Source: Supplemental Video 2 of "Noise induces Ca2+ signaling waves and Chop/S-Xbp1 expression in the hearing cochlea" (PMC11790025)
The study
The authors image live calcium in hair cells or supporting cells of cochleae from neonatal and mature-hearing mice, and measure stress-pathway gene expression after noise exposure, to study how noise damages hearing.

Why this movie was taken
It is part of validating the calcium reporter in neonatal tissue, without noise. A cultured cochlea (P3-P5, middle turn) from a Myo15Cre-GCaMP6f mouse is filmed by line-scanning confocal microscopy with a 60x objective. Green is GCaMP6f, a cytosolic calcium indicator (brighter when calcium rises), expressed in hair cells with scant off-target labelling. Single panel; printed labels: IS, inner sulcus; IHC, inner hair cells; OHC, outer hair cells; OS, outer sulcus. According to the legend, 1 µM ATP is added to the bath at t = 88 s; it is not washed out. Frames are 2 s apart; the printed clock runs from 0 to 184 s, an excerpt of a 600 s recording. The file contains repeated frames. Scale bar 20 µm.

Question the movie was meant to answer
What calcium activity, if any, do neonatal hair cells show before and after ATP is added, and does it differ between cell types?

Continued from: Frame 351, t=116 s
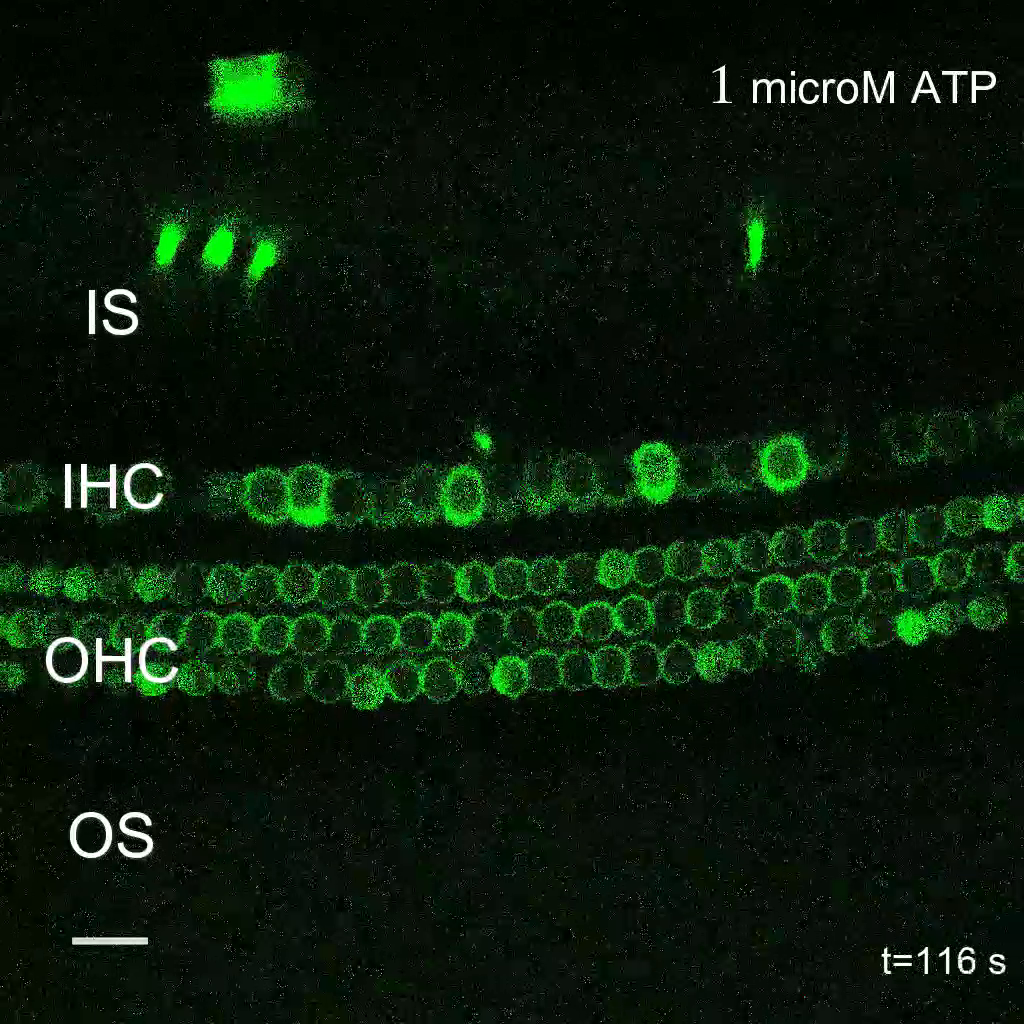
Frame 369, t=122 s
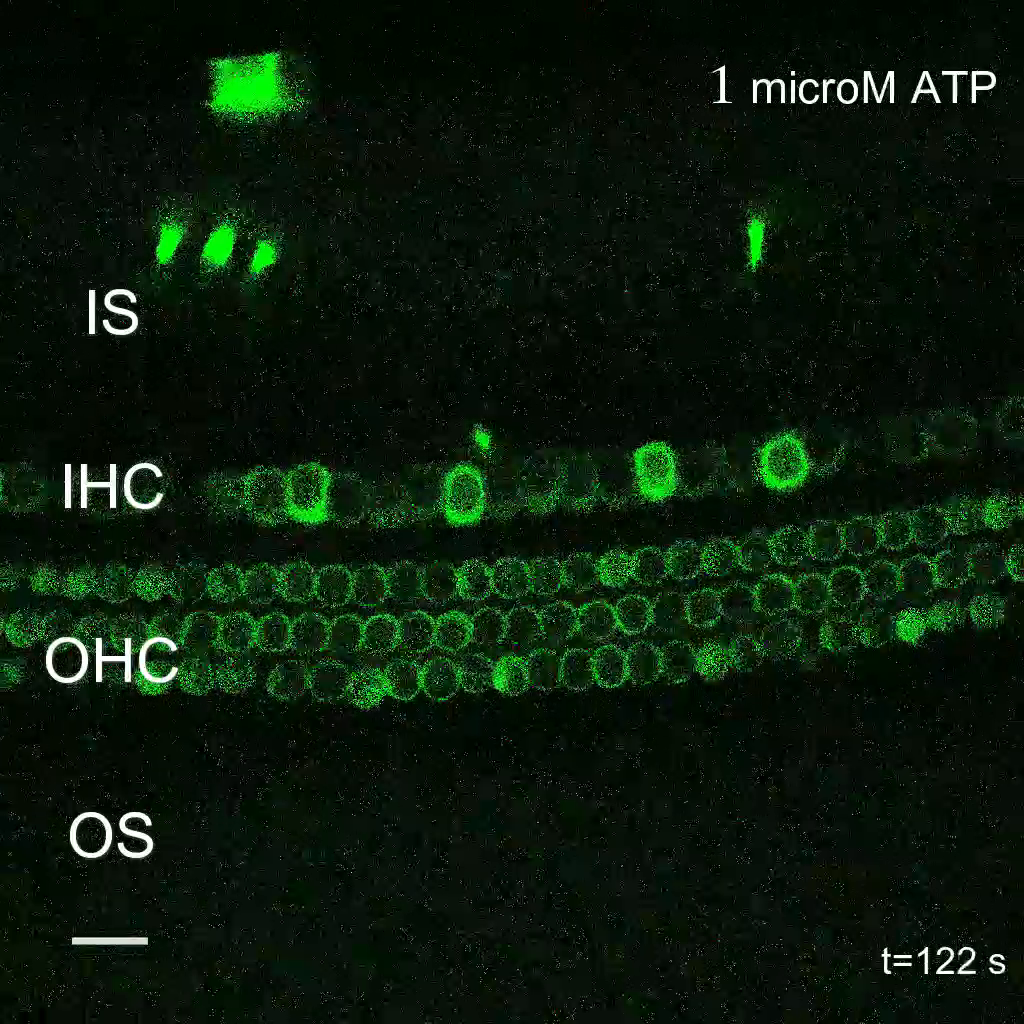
Calcium is close to baseline in most hair cells 34 s after ATP addition, with both types retaining only about a tenth of their rise. The IHC on the left side of the wedge-bearing cell keeps weakening and is now only modestly raised. The wedge, which is continuous with the rim of its IHC, shrinks only slightly, while the persistently bright pair and the recurrently active cell stay intense. ATP has not been washed out, so most IHCs have probably adapted, but these few may still be firing, be calcium-loaded or sit near saturation.

OHC rims thin in all three rows, and several filled profiles, including bright ones in the inner and outermost rows, become grainier. Pumps are probably overtaking fading P2X-driven and voltage-gated entry, as in the IHCs. Some of the final drop could be focus or compression, though the steady bright IHCs argue against a uniform loss.

The off-target inner sulcus cell that lies apart from the cluster has narrowed steadily, its bright area falling by about a third since 90 s, which suggests a slow recovery.

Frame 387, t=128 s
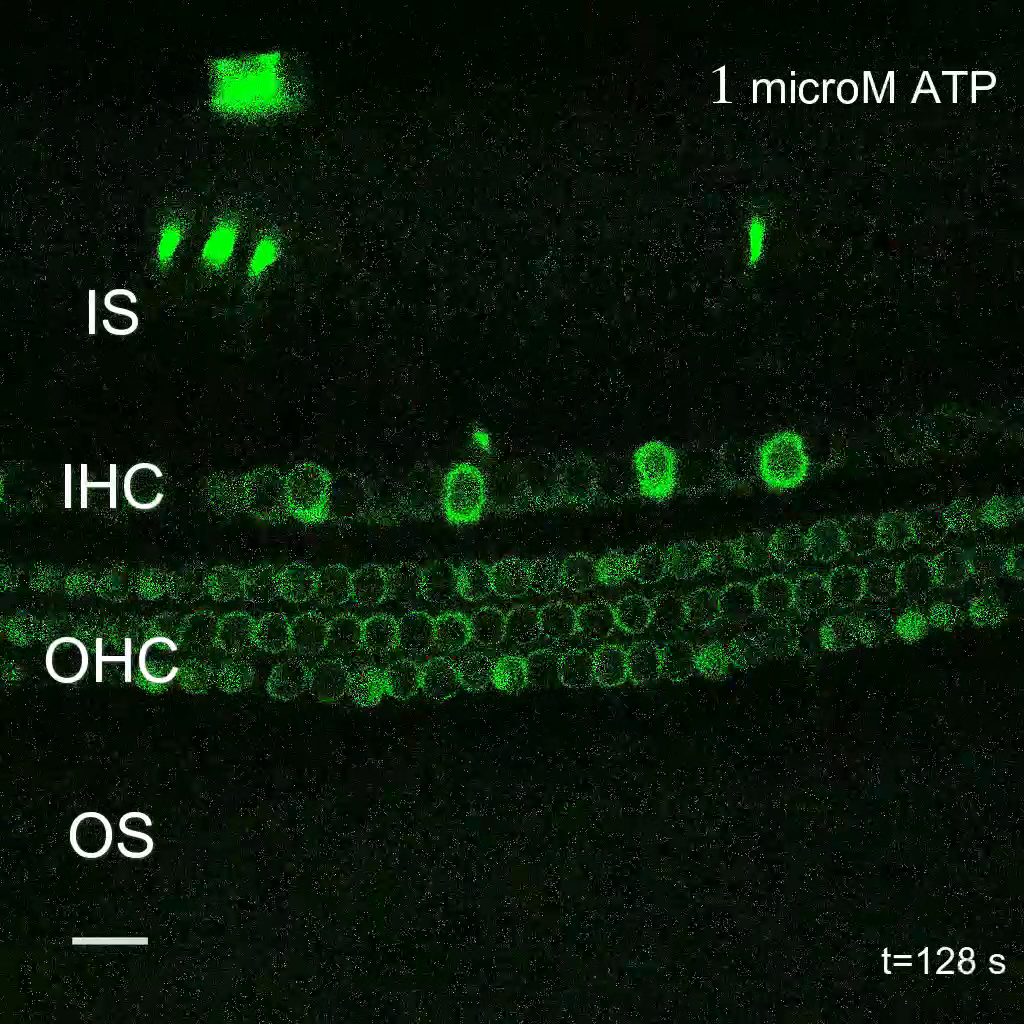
One of the last strongly raised IHCs begins to recover, 40 s after ATP addition and with ATP still in the bath. The IHC that carries the wedge, its cytoplasm on the side facing the OHCs, stays bright at 124 s, then thins and has lost about a third of its remaining rise by 128 s, though its rim and wedge are still visible. Its firing may be easing, or calcium entry may have fallen enough for its pumps to gain ground. The persistently bright pair and the recurrently active cell hold, so recovery times differ between cells.

OHC calcium is now back near its pre-ATP level in most cells. OHCs remain visible where IHCs do not because their resting rims were already brighter, not because their response is lasting longer. Both hair cell types have therefore largely adapted within 40 s.

In the inner sulcus, the isolated off-target cell and one cell of the cluster keep shrinking slowly, consistent with recovery, while the middle cell of the cluster and a neighbour enlarge again, so the off-target cells are no longer changing together.

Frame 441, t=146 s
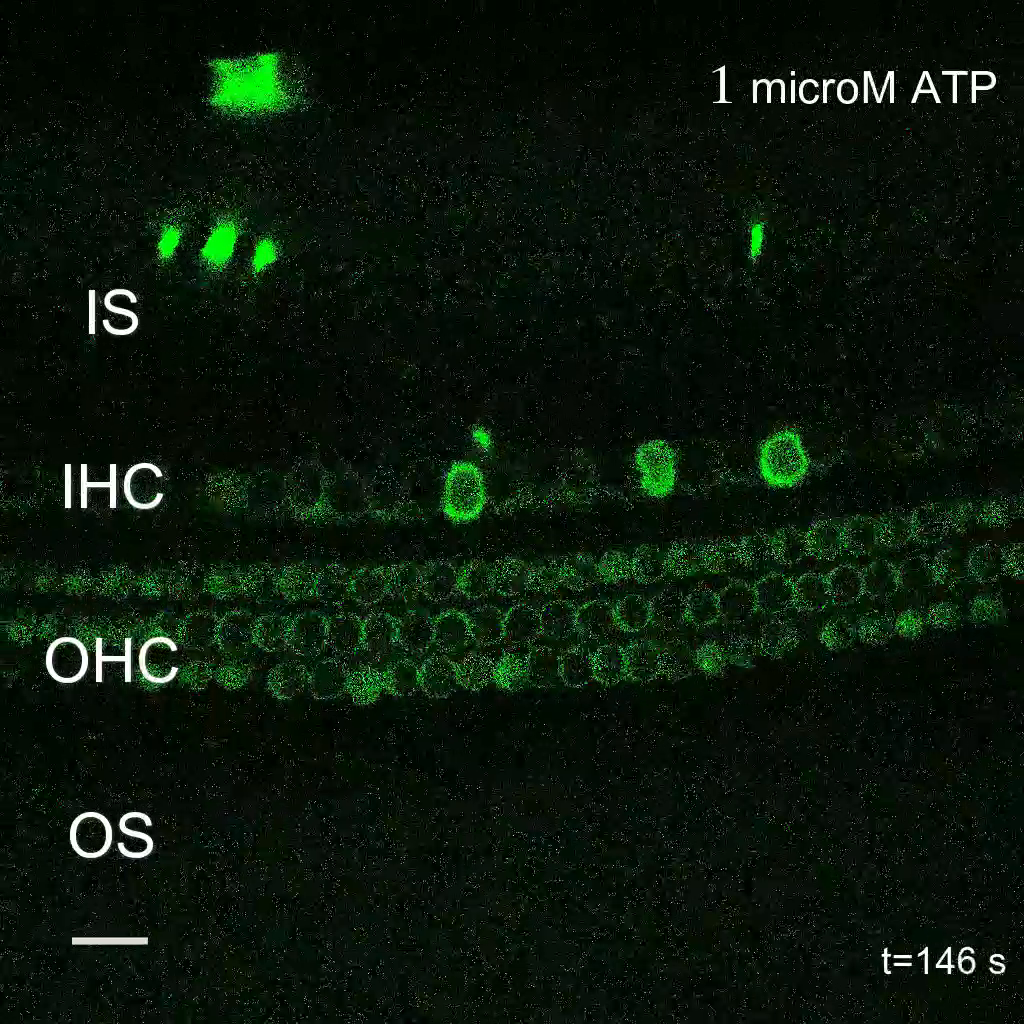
The wedge-bearing IHC returns to near rest, 58 s after ATP addition and with ATP not washed out. After its partial fall it holds through 130-140 s, then drops sharply by 142 s and is barely visible at 146 s. This stepwise loss would fit a final Cav1.3 burst ending, after which pumps clear the calcium, but ATP breakdown or fading P2X drive could also contribute. No fresh IHC transients stand out.

The recurrently active IHC is now the only cell still strongly raised by ATP, and it has started to decline, losing about a fifth of its rise and looking grainier and pinched at the sides. The persistently bright pair on either side holds.

OHC calcium changes little, since most cells had already returned to near their pre-ATP level. Cells nearest the IHCs turn from rings into grainy discs, suggesting a focus shift.

The middle cell of the inner sulcus cluster shrinks at 134-136 s and enlarges again by 144-146 s, which suggests a second calcium rise in that cell. The isolated off-target cell continues to narrow.

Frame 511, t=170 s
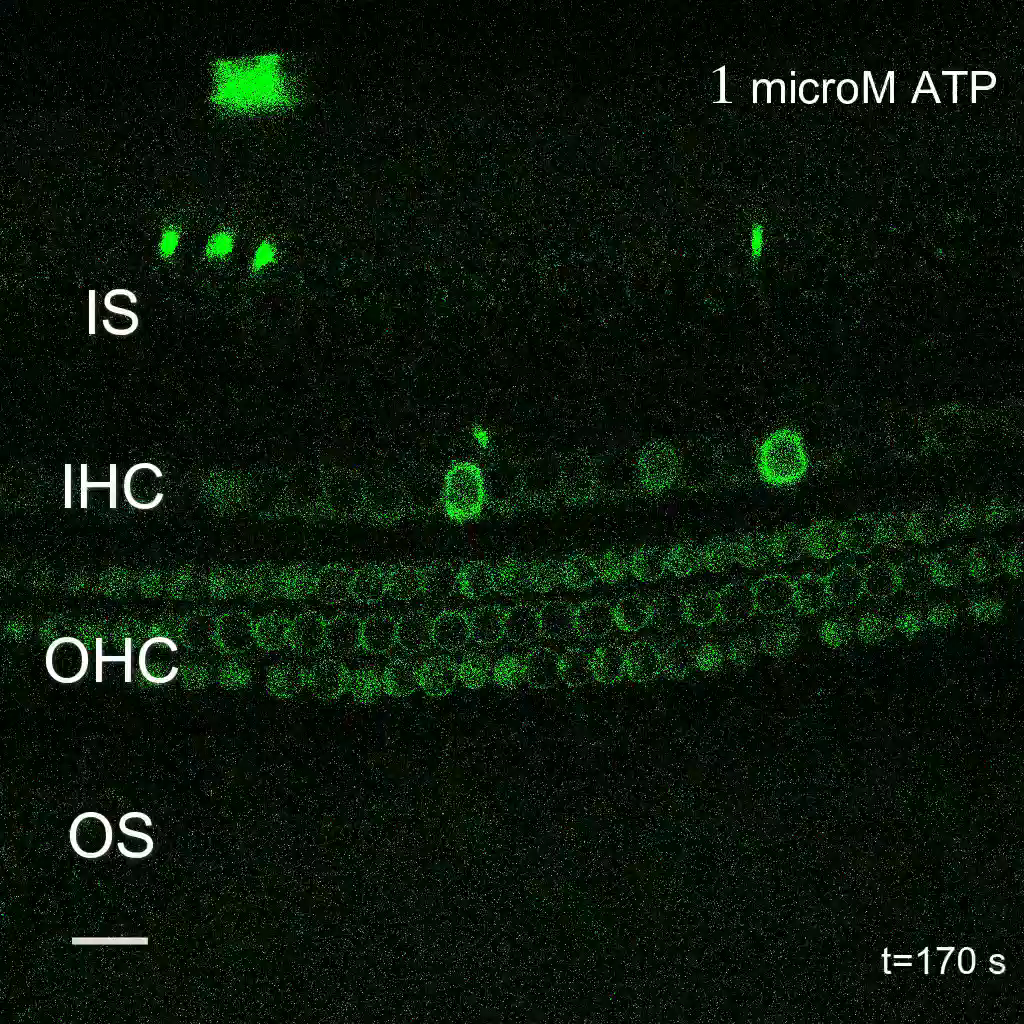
The last long ATP-evoked IHC rise ends, about 80 s after ATP addition and with ATP still present. The recurrently active cell between the persistently bright pair stays fairly strong to about 150 s, then fades over some 15-20 s to a faint, rounded profile. Pumps are probably overtaking calcium entry as the drive weakens. The bright pair on either side holds, arguing against bleaching or general defocus. A cell that fired repeatedly before ATP thus kept its ATP response longest, which hints that it is more excitable or clears calcium more slowly.

The wedge-bearing IHC near the left end brightens at 156 s and has fallen back by the next frame, as it did before ATP. Brief firing has therefore returned in at least one cell that had adapted.

The middle cell of the inner sulcus cluster shrinks by 154-156 s, enlarges around 164-166 s and shrinks again, while its neighbours stay steadier. With the earlier rise at 144-150 s, this suggests calcium oscillation, possibly from store release, though saturation leaves mainly its bright area to judge by.

OHCs show little further change and stay near their pre-ATP level.

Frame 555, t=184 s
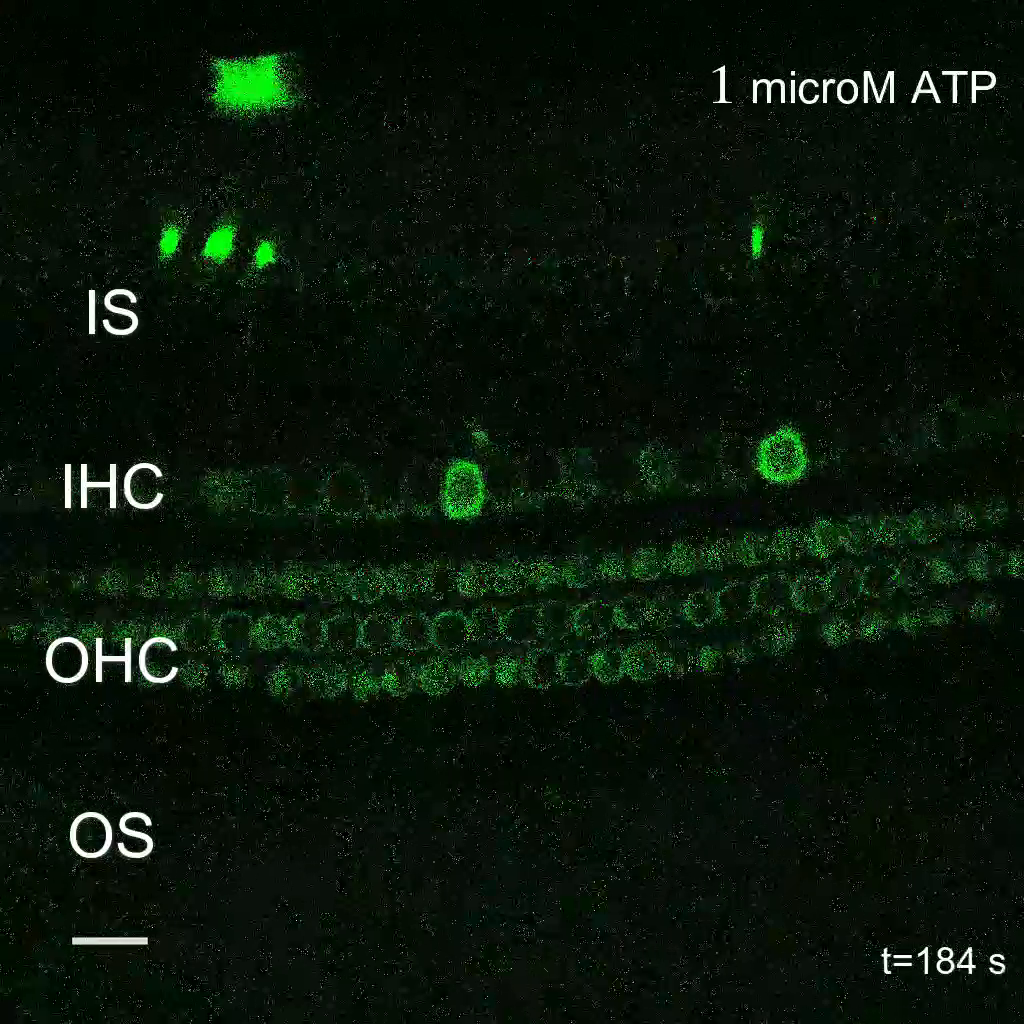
Most IHCs are near their resting calcium 96 s after ATP addition, with ATP still present. The recurrently active cell between the two bright IHCs loses its remaining rim by about 178 s and then stays faint. Adaptation, through P2X desensitisation, less Cav1.3 firing or ATP breakdown, probably lets pumps restore low calcium, and no strong new IHC transient appears. The original bright pair holds, only slightly dimmer than before ATP.

The middle inner sulcus cell enlarges at 174 s, shrinks by 178 s and enlarges again at 182 s, beside steadier neighbours. It has now risen repeatedly since 128 s, at intervals that shorten from almost 20 s to about 8 s, so calcium oscillation is likely, perhaps from repeated store release. A small body beside the left-hand bright IHC, raised since ATP, falls abruptly between 178 and 180 s, from falling calcium or a focus change.

OHCs change little. Across the excerpt, ATP drives a fast, strong response in IHCs and a slightly later, patchier and proportionally smaller one in OHCs. Both adapt on similar schedules, except for two IHCs that stay raised much longer.

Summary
Before hearing begins, IHCs generate their own calcium activity, probably through Cav1.3 action potentials. From 0 to 84 s, several IHCs rose and recovered, some for only one frame and some loosely together around 20-26 s, while OHCs showed no transients beyond flicker. Two IHCs were bright from the start. Three IHCs rose together at 86 s, and at 88 s, the stated time of ATP addition, nearly the whole row was bright. OHCs began to rise at 88 s and reached their plateau at about 94 s, or 100 s in the middle row, with bright cells beside dim ones. ATP probably acts through P2X channels and the Cav1.3 entry they trigger, with store release or potassium from unlabelled supporting cells adding to it.

IHC calcium eased from about 92-94 s, and the typical IHC had lost half its rise by about 106 s. The typical responding OHC reached that point at about 109 s. Both were near baseline by 128 s. Two IHCs stayed raised longer, until about 142 and 170 s. By 184 s only the original bright IHC pair stood out. ATP was not washed out, so the decline suggests receptor desensitisation, reduced firing or ATP breakdown.

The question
The movie answers this in good part. Spontaneous activity is resolvable in single IHCs (for example 8, 16, 20, 24-30, 56-58, 70 and 76 s) but not in OHCs, although slow sampling could hide brief OHC events. In other work, OHC spontaneous activity is strongest around birth and stops at about P4 in the base and a couple of days later in the apex (PMC6484507), so these OHCs may be near the end of that period. After ATP, both types respond: IHCs almost fully by 88 s, OHCs mostly 2-4 s later and unevenly. They then adapt on similar schedules, OHCs about 3 s behind. The displayed signal rises more in IHCs (about 4.7-fold against 2.7-fold in responding OHCs), and saturation would only hide more of the IHC rise, but section depth and display contrast leave the size approximate. IHC activity at 86 s, no vehicle control and a single culture leave the causal role of ATP probable rather than proven.

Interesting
1. The persistently bright IHC pair shows almost no ATP rise: a tenth at most, partly light from neighbours. Both cells then dim by about a tenth by 184 s. These cells may be calcium-loaded or damaged, or saturation may hide a rise. Confidence is moderate for the missing response and low for its cause. Lower detector gain, a ratiometric indicator and a cell-death dye would help.

2. IHCs recover at very different times. The cell between the bright pair, recurrently active before ATP, stayed high until about 150 s, and the wedge-bearing cell, which also fired before ATP, until about 140 s, yet the previously active left-end cell was half recovered by 101 s. The wedge-bearing cell flashed again at 156 s. Cells may differ in excitability or calcium clearance. The spread is clear; its cause is unknown. Patch recordings with Cav1.3, P2X or pump block could test this.

3. Off-target inner sulcus cells respond too, and mostly longer than hair cells. A large patch, faint at 0 s, is intense at 88 s and still well raised at 184 s, while an isolated cell recovers by about 160 s. Another cell oscillates from about 128 to 182 s, its intervals shortening from almost 20 s to about 8 s. Store release is possible; confidence is high for the response and moderate for oscillation. P2Y block, store depletion and cell-type markers would test it.

